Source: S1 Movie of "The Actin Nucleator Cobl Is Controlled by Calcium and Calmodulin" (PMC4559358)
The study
The authors work on Cobl, a protein that nucleates actin filaments (starts new ones) and has some role in the early branching of neurons. They use cultured primary rat hippocampal neurons, tissue slices and biochemistry to ask how Cobl is regulated while dendrites form.

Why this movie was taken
It is part of the basic description of where Cobl is in living, developing dendrites. The neuron was transfected with GFP-Cobl at day 6 in culture and imaged at day 7, with no drug treatment described for this recording. There is one panel and one channel, shown in grey: brighter means more GFP-Cobl signal. The lines in the field are dendrite sections. Spinning disc z-stacks (7 to 17 planes, 0.31 µm apart) were taken about every 10 s; 94 frames, with the printed clock running from 0 to 15 min 28 s. The printed scale bar is 1 µm. The coloured bar at lower right is labelled Time and is not an intensity scale.

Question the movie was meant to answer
How is GFP-Cobl distributed along dendrites over time, and does its local signal have any relation to changes in dendrite shape?

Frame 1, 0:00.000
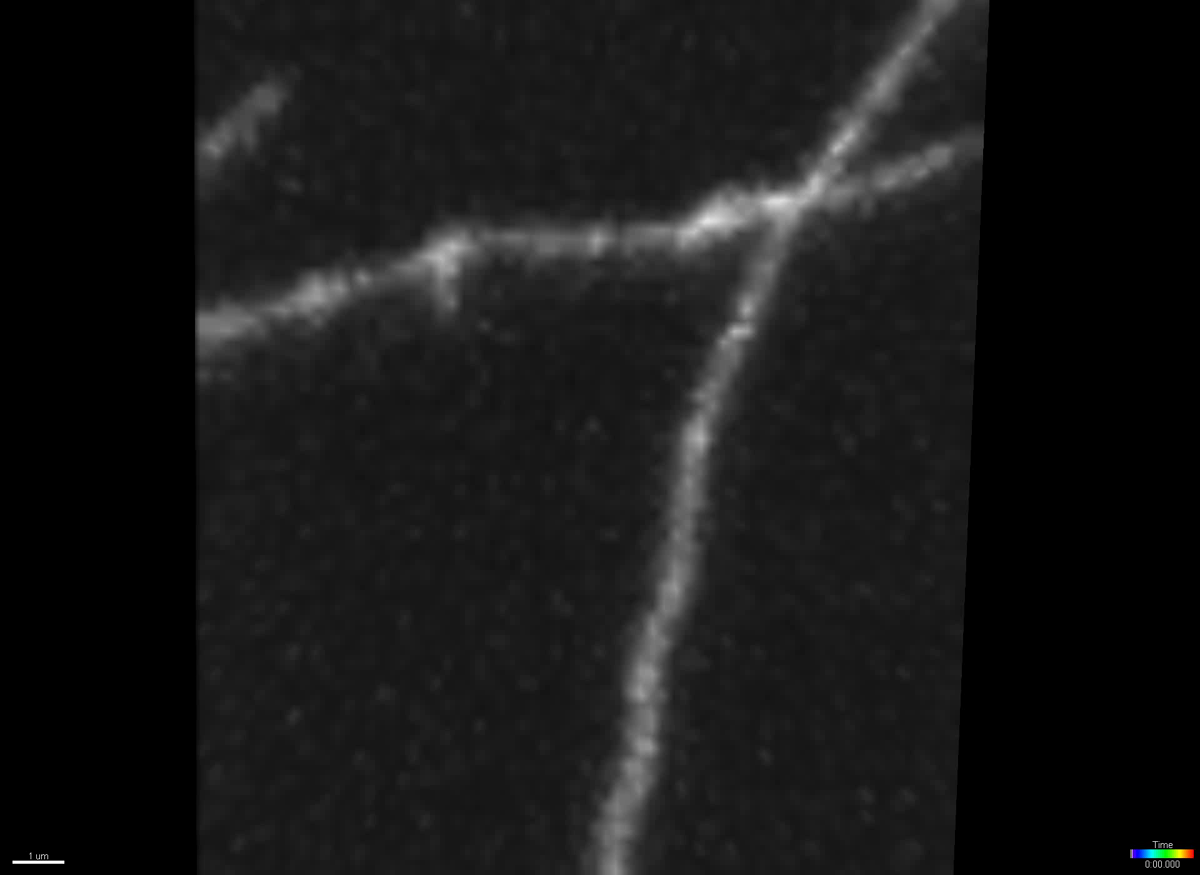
Young hippocampal neurons at day 7 in culture are still building their dendritic trees. A new branch usually starts when actin filaments assembling beneath the membrane push out a thin protrusion, which either retracts or is stabilised and later invaded by microtubules. From other work, Cobl supplies new filaments by gathering actin monomers on its WH2 domains, and neurons lacking it form fewer dendritic branches. This recording asks whether Cobl gathers at particular dendritic sites, and whether it does so before, during or after the membrane there changes shape.

At the start, GFP-Cobl fills the dendrite sections along their length but unevenly, as expected if a diffuse pool coexists with local accumulations. One dendrite already carries a side protrusion about 1 µm long, with GFP-Cobl enriched at its base and extending more weakly into it. Further along, the same dendrite has a bright, thickened stretch near where it meets the long, smoother process. The junction's own brightness may partly be two overlapping processes summed.

A single frame cannot show whether the protrusion is growing or retracting. Without a volume marker, bright spots could also simply be thicker dendrite, so the timing of signal and shape changes will matter most.

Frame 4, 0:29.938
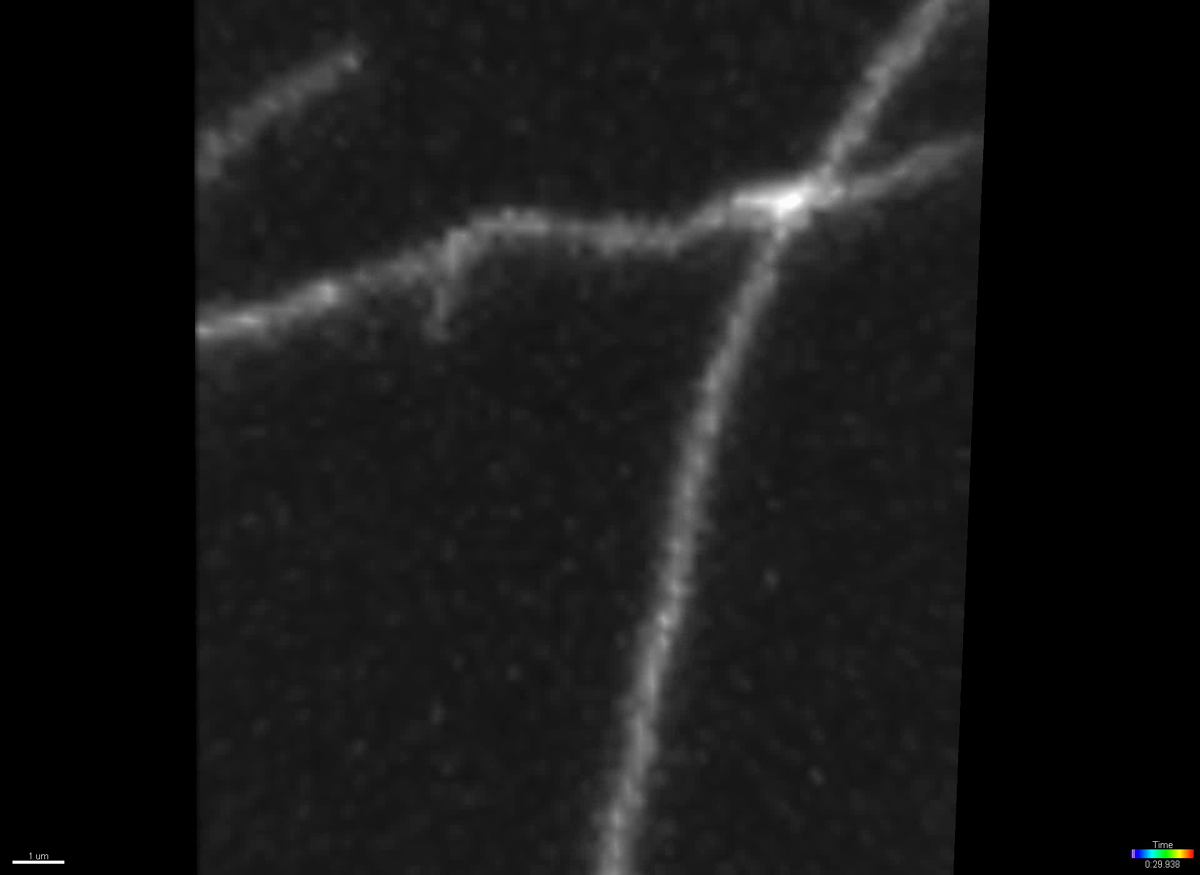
GFP-Cobl redistributes within seconds while the thin processes keep remodelling. The accumulation in the thickened dendrite stretch shifts about 1.5 µm toward the junction, and the stretch it leaves becomes thinner and dimmer. Signal and thickness therefore move together, which suggests a mobile swelling or actin-rich patch carrying Cobl rather than Cobl bound at a fixed site. Sliding of one process over another could also brighten the junction.

The side protrusion, at a slight bend in the dendrite, lengthens by roughly 0.5 µm and becomes slimmer while the GFP-Cobl at its base fades. This fits Cobl being enriched early and then dispersing as filaments extend, but one case over 30 s, without a volume marker, cannot separate that from cytoplasm thinning at the base.

Beyond the junction, the long process pushes out a GFP-Cobl-containing side protrusion about 0.7 µm long at 0:20. It is absent at 0:10 and again at 0:30, so an attempt can begin and end within 20 s.

The separate process also advances, by about 1.5 µm, with no marked GFP-Cobl peak at its tip. Such speed suits actin-driven extension, although movement into the imaged volume could contribute. Strong tip enrichment is thus not evident during this advance.

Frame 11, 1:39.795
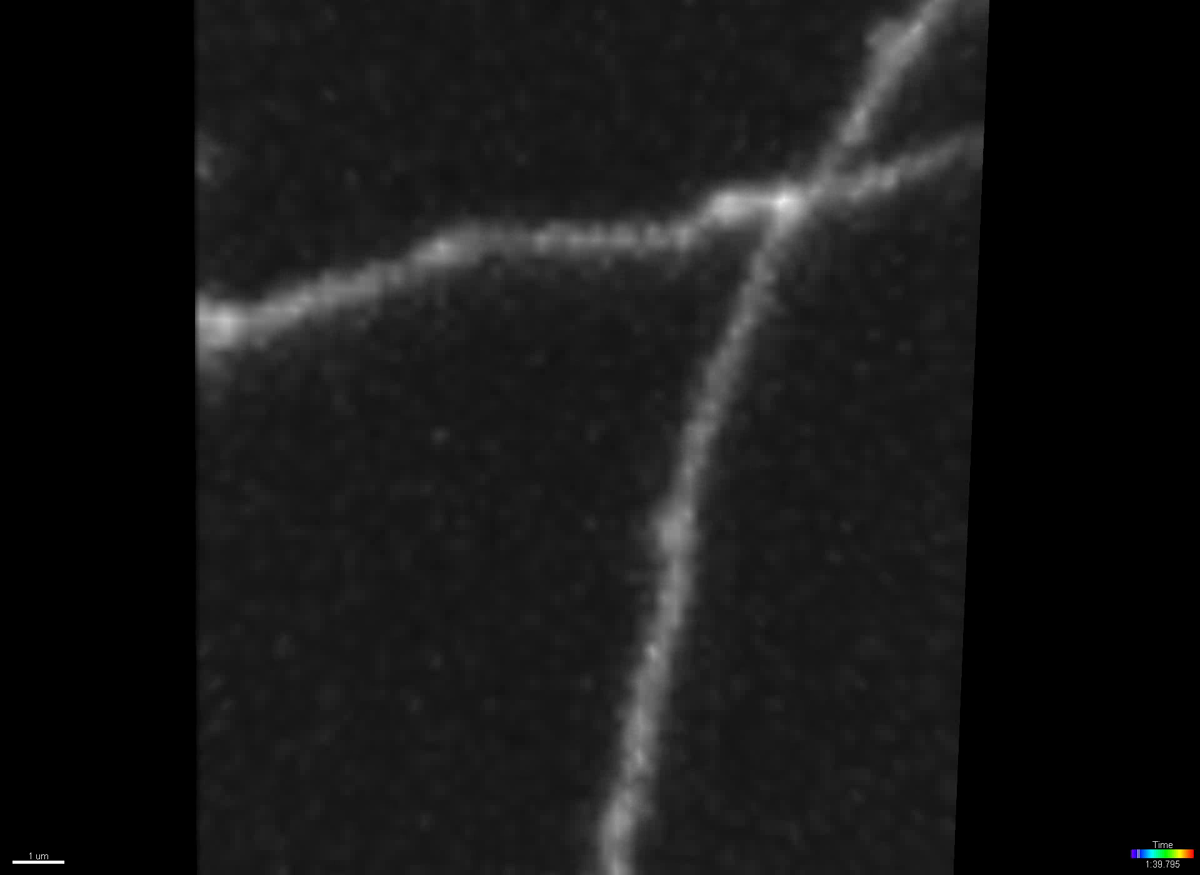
The neuron withdraws both thin processes, so neither extension was stabilised into a branch. The side protrusion shortens to a blunt stub within about 30 s and is gone by roughly 1:20, while the separate process pulls back more than 3 µm with a rounded, GFP-Cobl-containing tip. Filament disassembly and myosin-driven pulling probably retract them, their contents draining back toward the shaft. The fading of Cobl at the protrusion's base thus came shortly before collapse, which weakens my earlier link between dispersal and productive extension. By 1:10 GFP-Cobl is concentrated in the stub, then disperses as the stub is absorbed, as returning cytoplasm would.

New sites appear elsewhere. The dendrite swells and gains GFP-Cobl where it enters the field, and the smooth long process now bears two small bulges, one midway and one beyond the junction, where the brief protrusion stood at 0:20. Signal and width rise together at this sampling, so Cobl may be driving local actin assembly or simply filling thicker cytoplasm. Whether these bulges become protrusions is the useful test. The patch beside the junction persists but spreads back along the dendrite.

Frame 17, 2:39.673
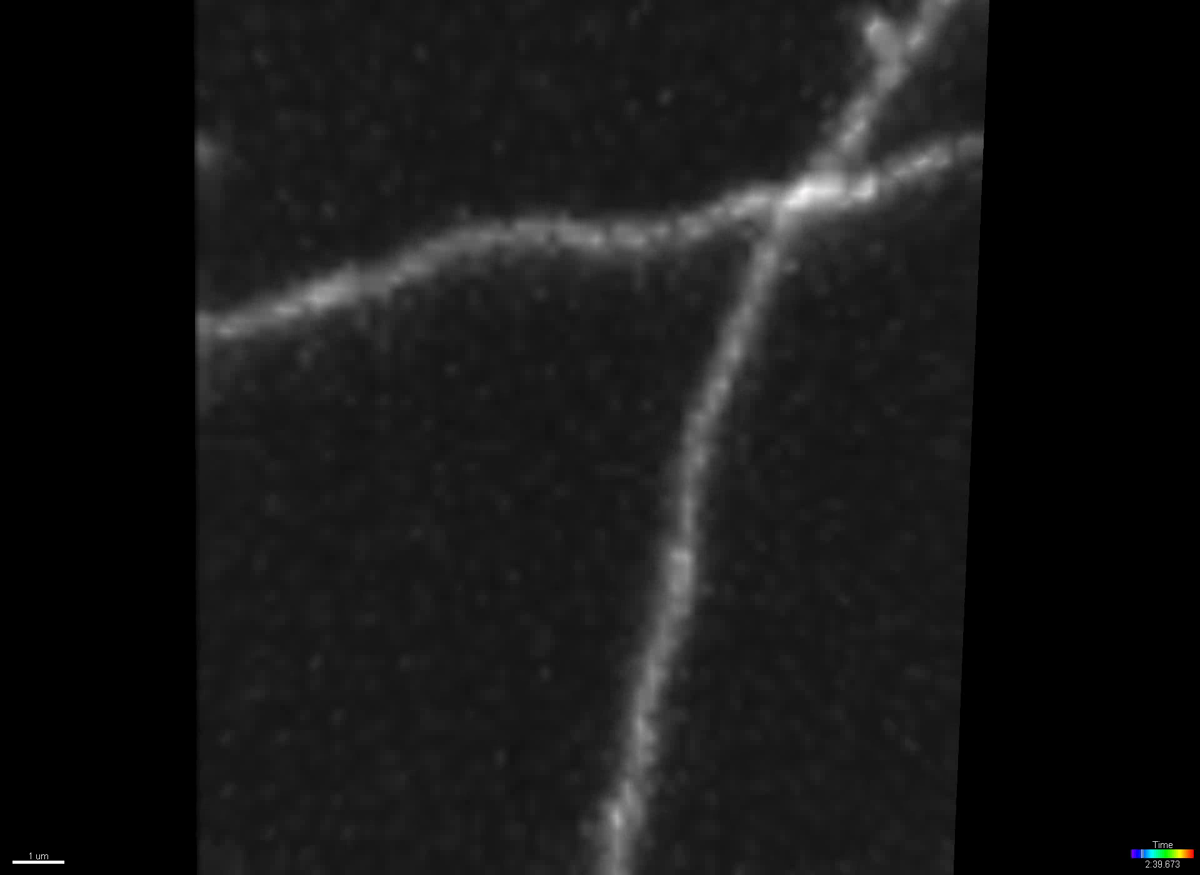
The neuron pushes out a side protrusion from the long process beyond the junction, at the site of the brief attempt at 0:20. The bulge there brightens with GFP-Cobl within about 10 s, sprouts by 2:10 and becomes a protrusion nearly 1 µm long by 2:39, keeping GFP-Cobl from base to blunt tip. Cobl is thus present from the earliest stage, and probably adds actin filaments there, though cytoplasm filling the bulge would look similar.

Enrichment alone does not commit a site. The midway bulge spreads into a longer, lower swelling without producing a protrusion, and a small bulge at the dendrite's bend lasts for only one 10 s frame, near 2:00.

GFP-Cobl patches also travel. The swelling where the dendrite enters the field moves roughly 2 µm toward the junction and the dendrite thins behind it, supporting a mobile swelling or Cobl-rich patch. The junction patch shifts into and just past the crossing. This hints that the dendrite continues across the long process, although changing overlap could mimic that movement.

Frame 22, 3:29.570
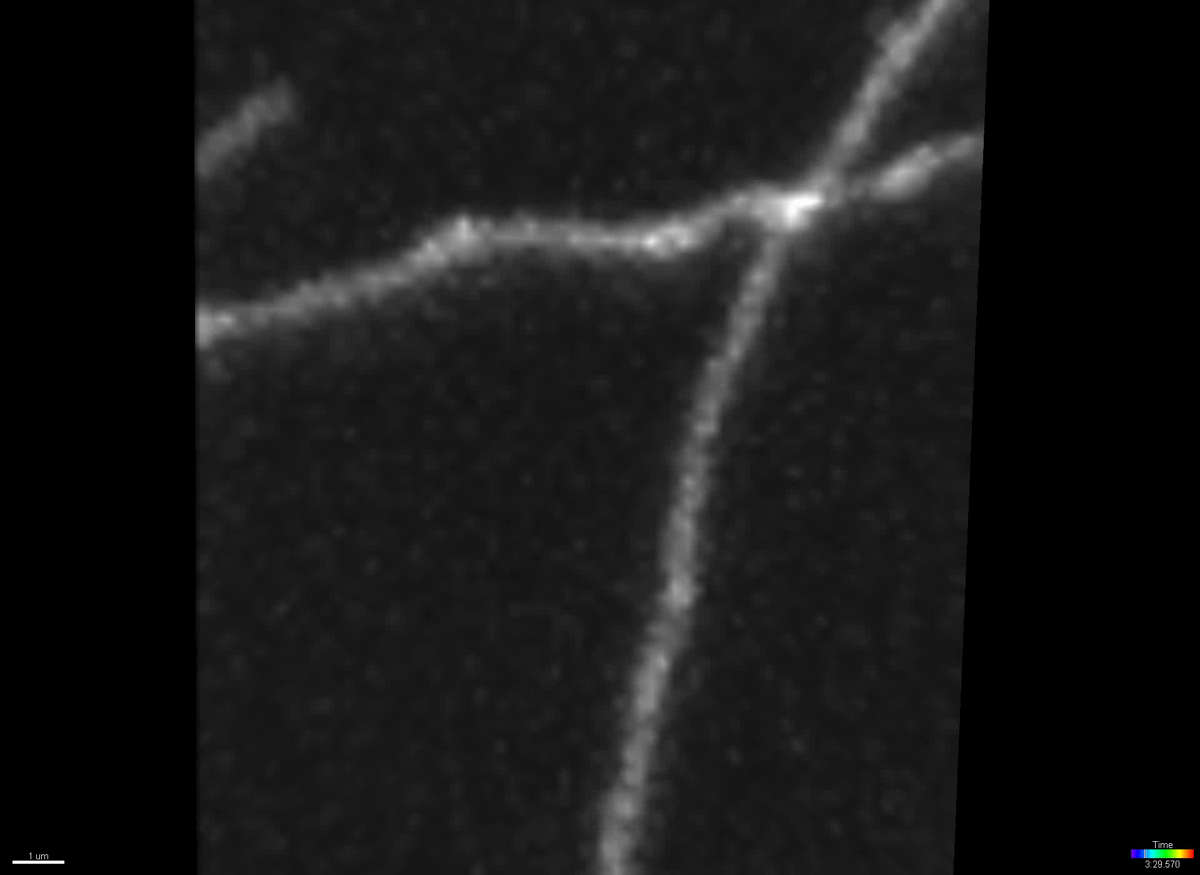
The neuron takes back its newest side protrusion on the long process. It shrinks, briefly reappears and ends as a low bump, so GFP-Cobl present from the first bulge did not secure it. If Cobl does add filaments here, stabilisation probably needs something more, such as filament bundling or microtubule entry.

The separate process returns, reaching about 2 µm into the field, mostly in one jump of 10 s around 3:00–3:10, then swings and lengthens a little. Its GFP-Cobl is fairly even, with no strong tip peak. That speed suits fast actin-driven extension, but sweeping in from outside the field is also possible.

Along the dendrite, GFP-Cobl resolves into several patches: at a bend, before the crossing, at it and beyond it. Those at the bend and before the crossing coincide with thickening. The patch before the crossing brightens, blurs and brightens again within 20 s, suggesting repeated local assembly or passing cytoplasm. The separate swelling beyond the crossing strengthens the view that the dendrite continues across.

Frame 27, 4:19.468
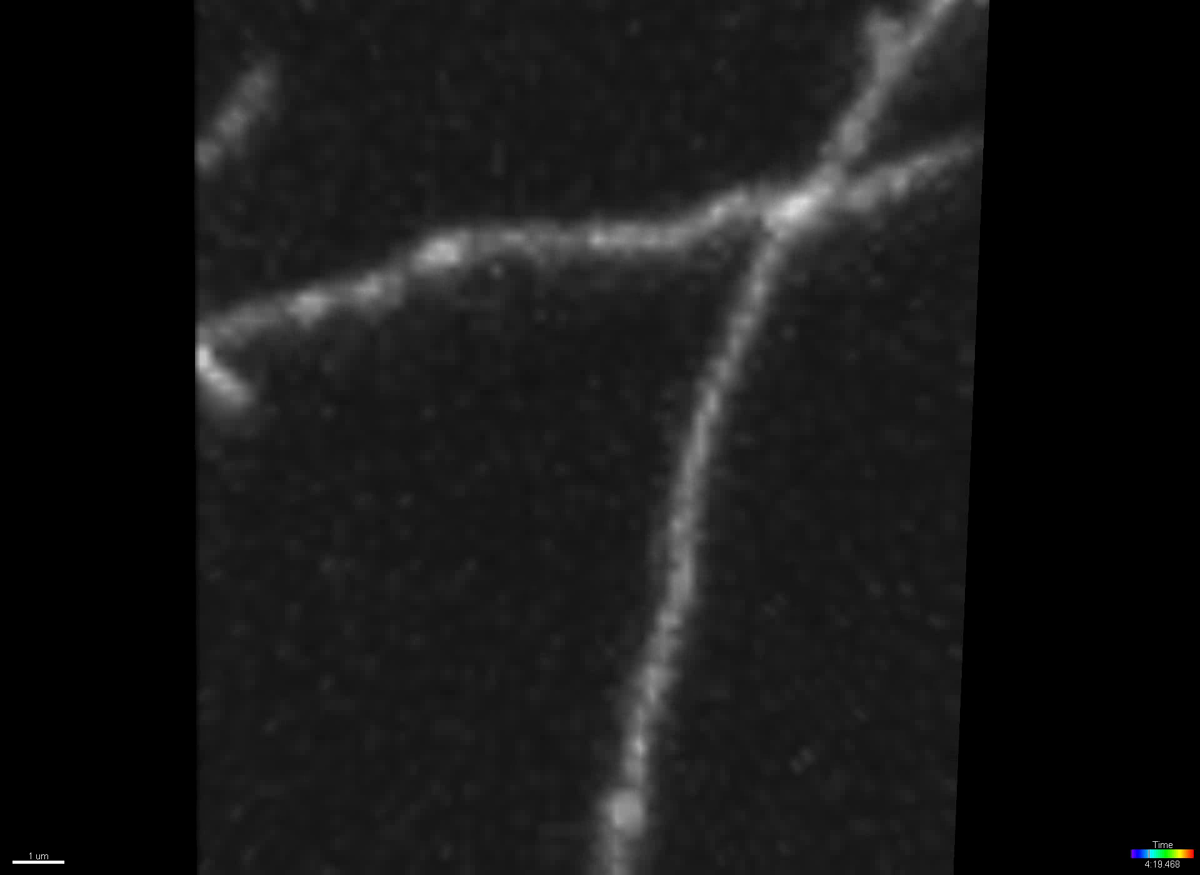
The neuron tries again at a site it had just abandoned: a side protrusion regrows from the low bump on the long process by about 3:50 and is still there at 4:19, carrying GFP-Cobl. Retraction therefore did not erase the site, and leftover filaments, membrane anchors or Cobl itself may let it restart.

Where the dendrite enters the field, GFP-Cobl builds up from about 3:50, and a bright protrusion over 1 µm long appears between 4:09 and 4:19. Accumulation some 20–30 s beforehand fits Cobl supplying filaments for outgrowth, but the base lies at the field edge, so a protrusion swinging in from outside would look the same.

The separate process withdraws almost completely, then returns to nearly 2 µm, again without a strong tip peak. The patch at the bend persists, whereas those before and beyond the crossing weaken, so Cobl patches differ in lifetime. A rounded, Cobl-rich bulge has just formed near the far end of the long process, making it a new test site.

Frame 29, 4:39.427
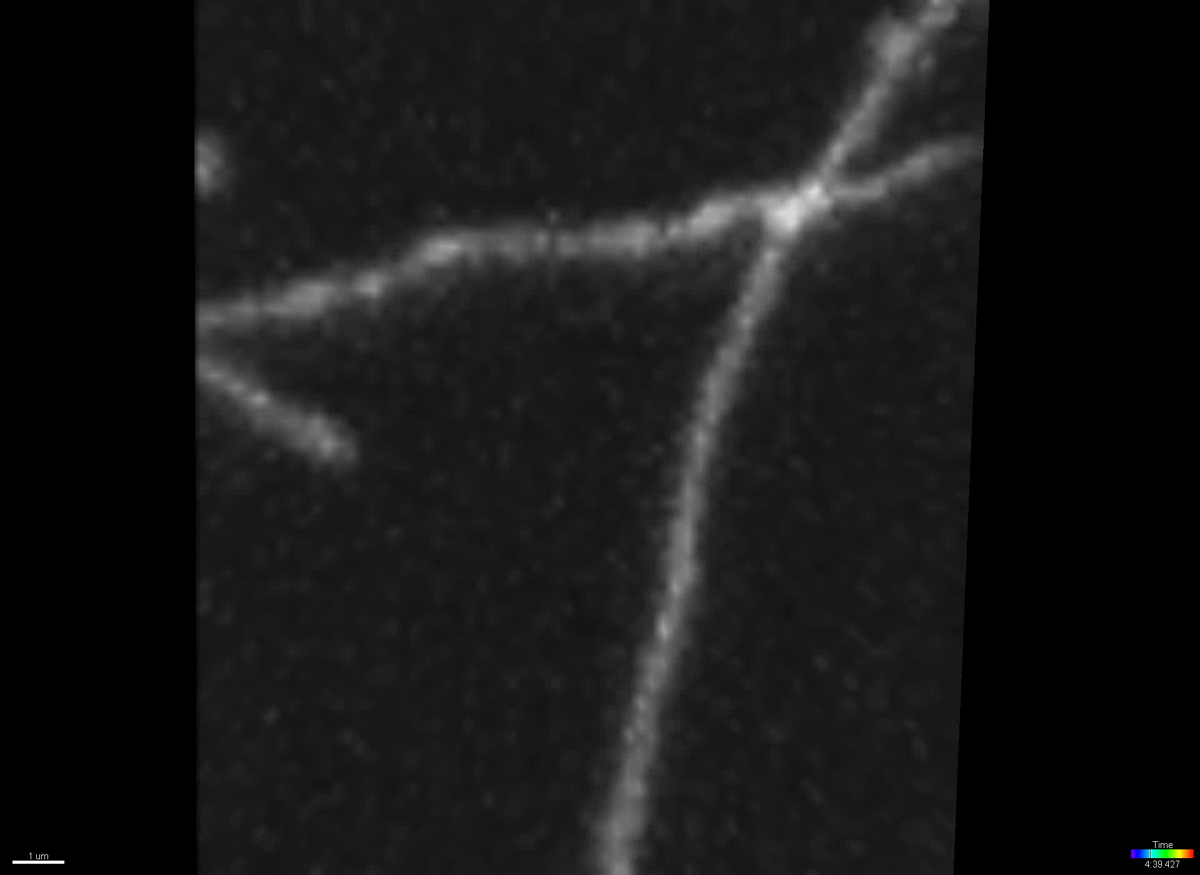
The neuron drives the protrusion near the field edge steadily outward, from about 1.3 to 3.5 µm in 20 s. Roughly 1 µm per 10 s, mostly along the protrusion's own axis, suits sustained actin assembly and makes swinging in from outside less likely. The protrusion still meets the dendrite at 4:29, supporting a dendritic origin, but by 4:39 any junction lies outside the field. GFP-Cobl was brightest at the base when the protrusion appeared; it then dims there and spreads along the shaft, with only a modest increase toward the broad tip. Early Cobl enrichment could seed filaments that others elongate, though cytoplasm redistributing into the longer process would look similar.

Meanwhile the separate process retracts from about 2 µm to a rounded stub, so neighbouring processes are controlled independently. The far bulge on the long process vanishes within 10 s without forming a protrusion, and the regrown side protrusion shrinks to a Cobl-containing swelling. Enrichment again fails to guarantee outgrowth. The bend patch persists, though dimmer.

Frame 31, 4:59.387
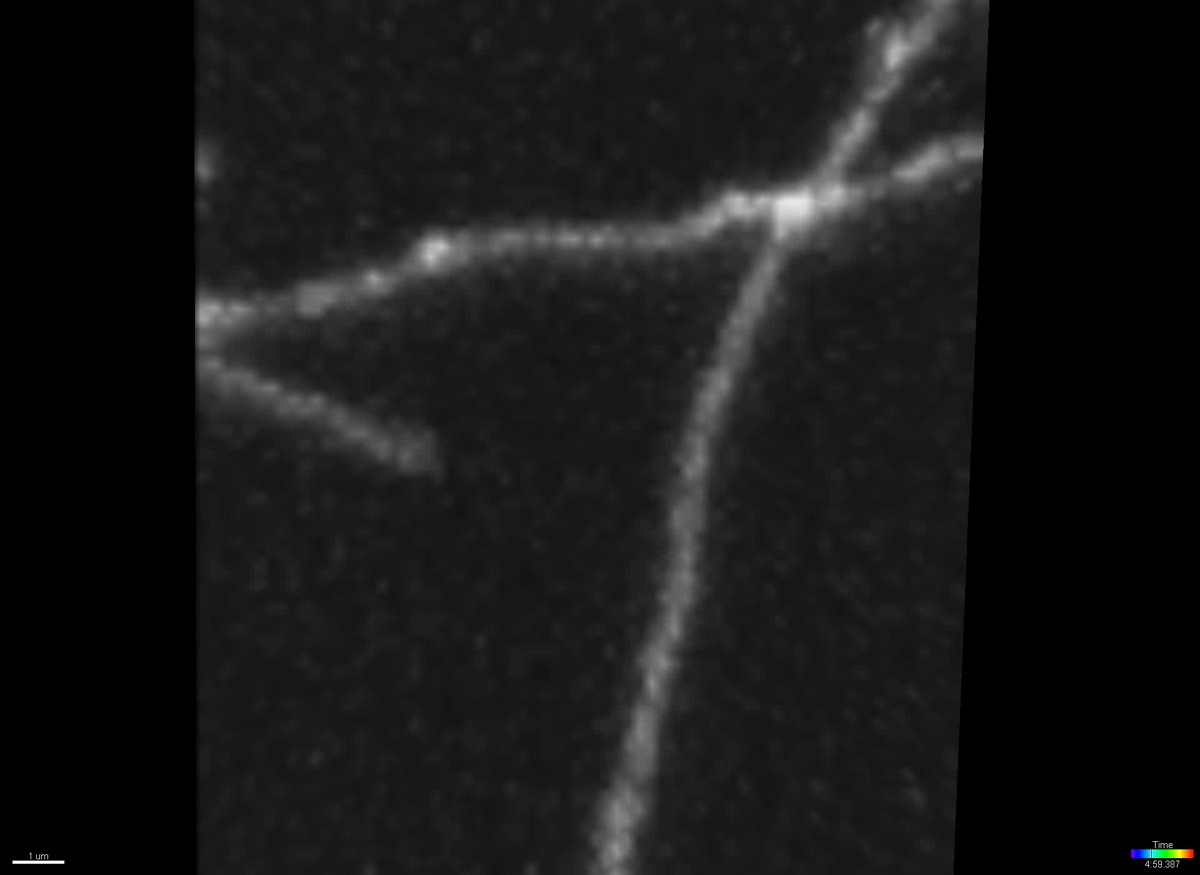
The neuron keeps extending the protrusion near the field edge, from about 3.5 to 5.2 µm in 20 s. Advance of roughly 0.8 µm per 10 s, only slightly slower than before, suits continuing actin assembly. The shaft dims as it lengthens and the blunt tip gains no GFP-Cobl peak, so Cobl is probably not concentrated where the tip advances.

By 4:59 the dendrite brightens at the field edge and again appears joined to the protrusion's base, strengthening the case for a dendritic origin. Cobl may be returning there to supply more filaments, or thicker cytoplasm may have moved into view; this rise follows outgrowth rather than preceding it.

At the bend, GFP-Cobl recovers and condenses into a compact spot while the stretch toward the crossing thins, so my "dimmer" reading was a passing dip. No protrusion emerges there. The separate process's stub nearly disappears, while the recurrent site on the long process shows a short projection with a bright base.

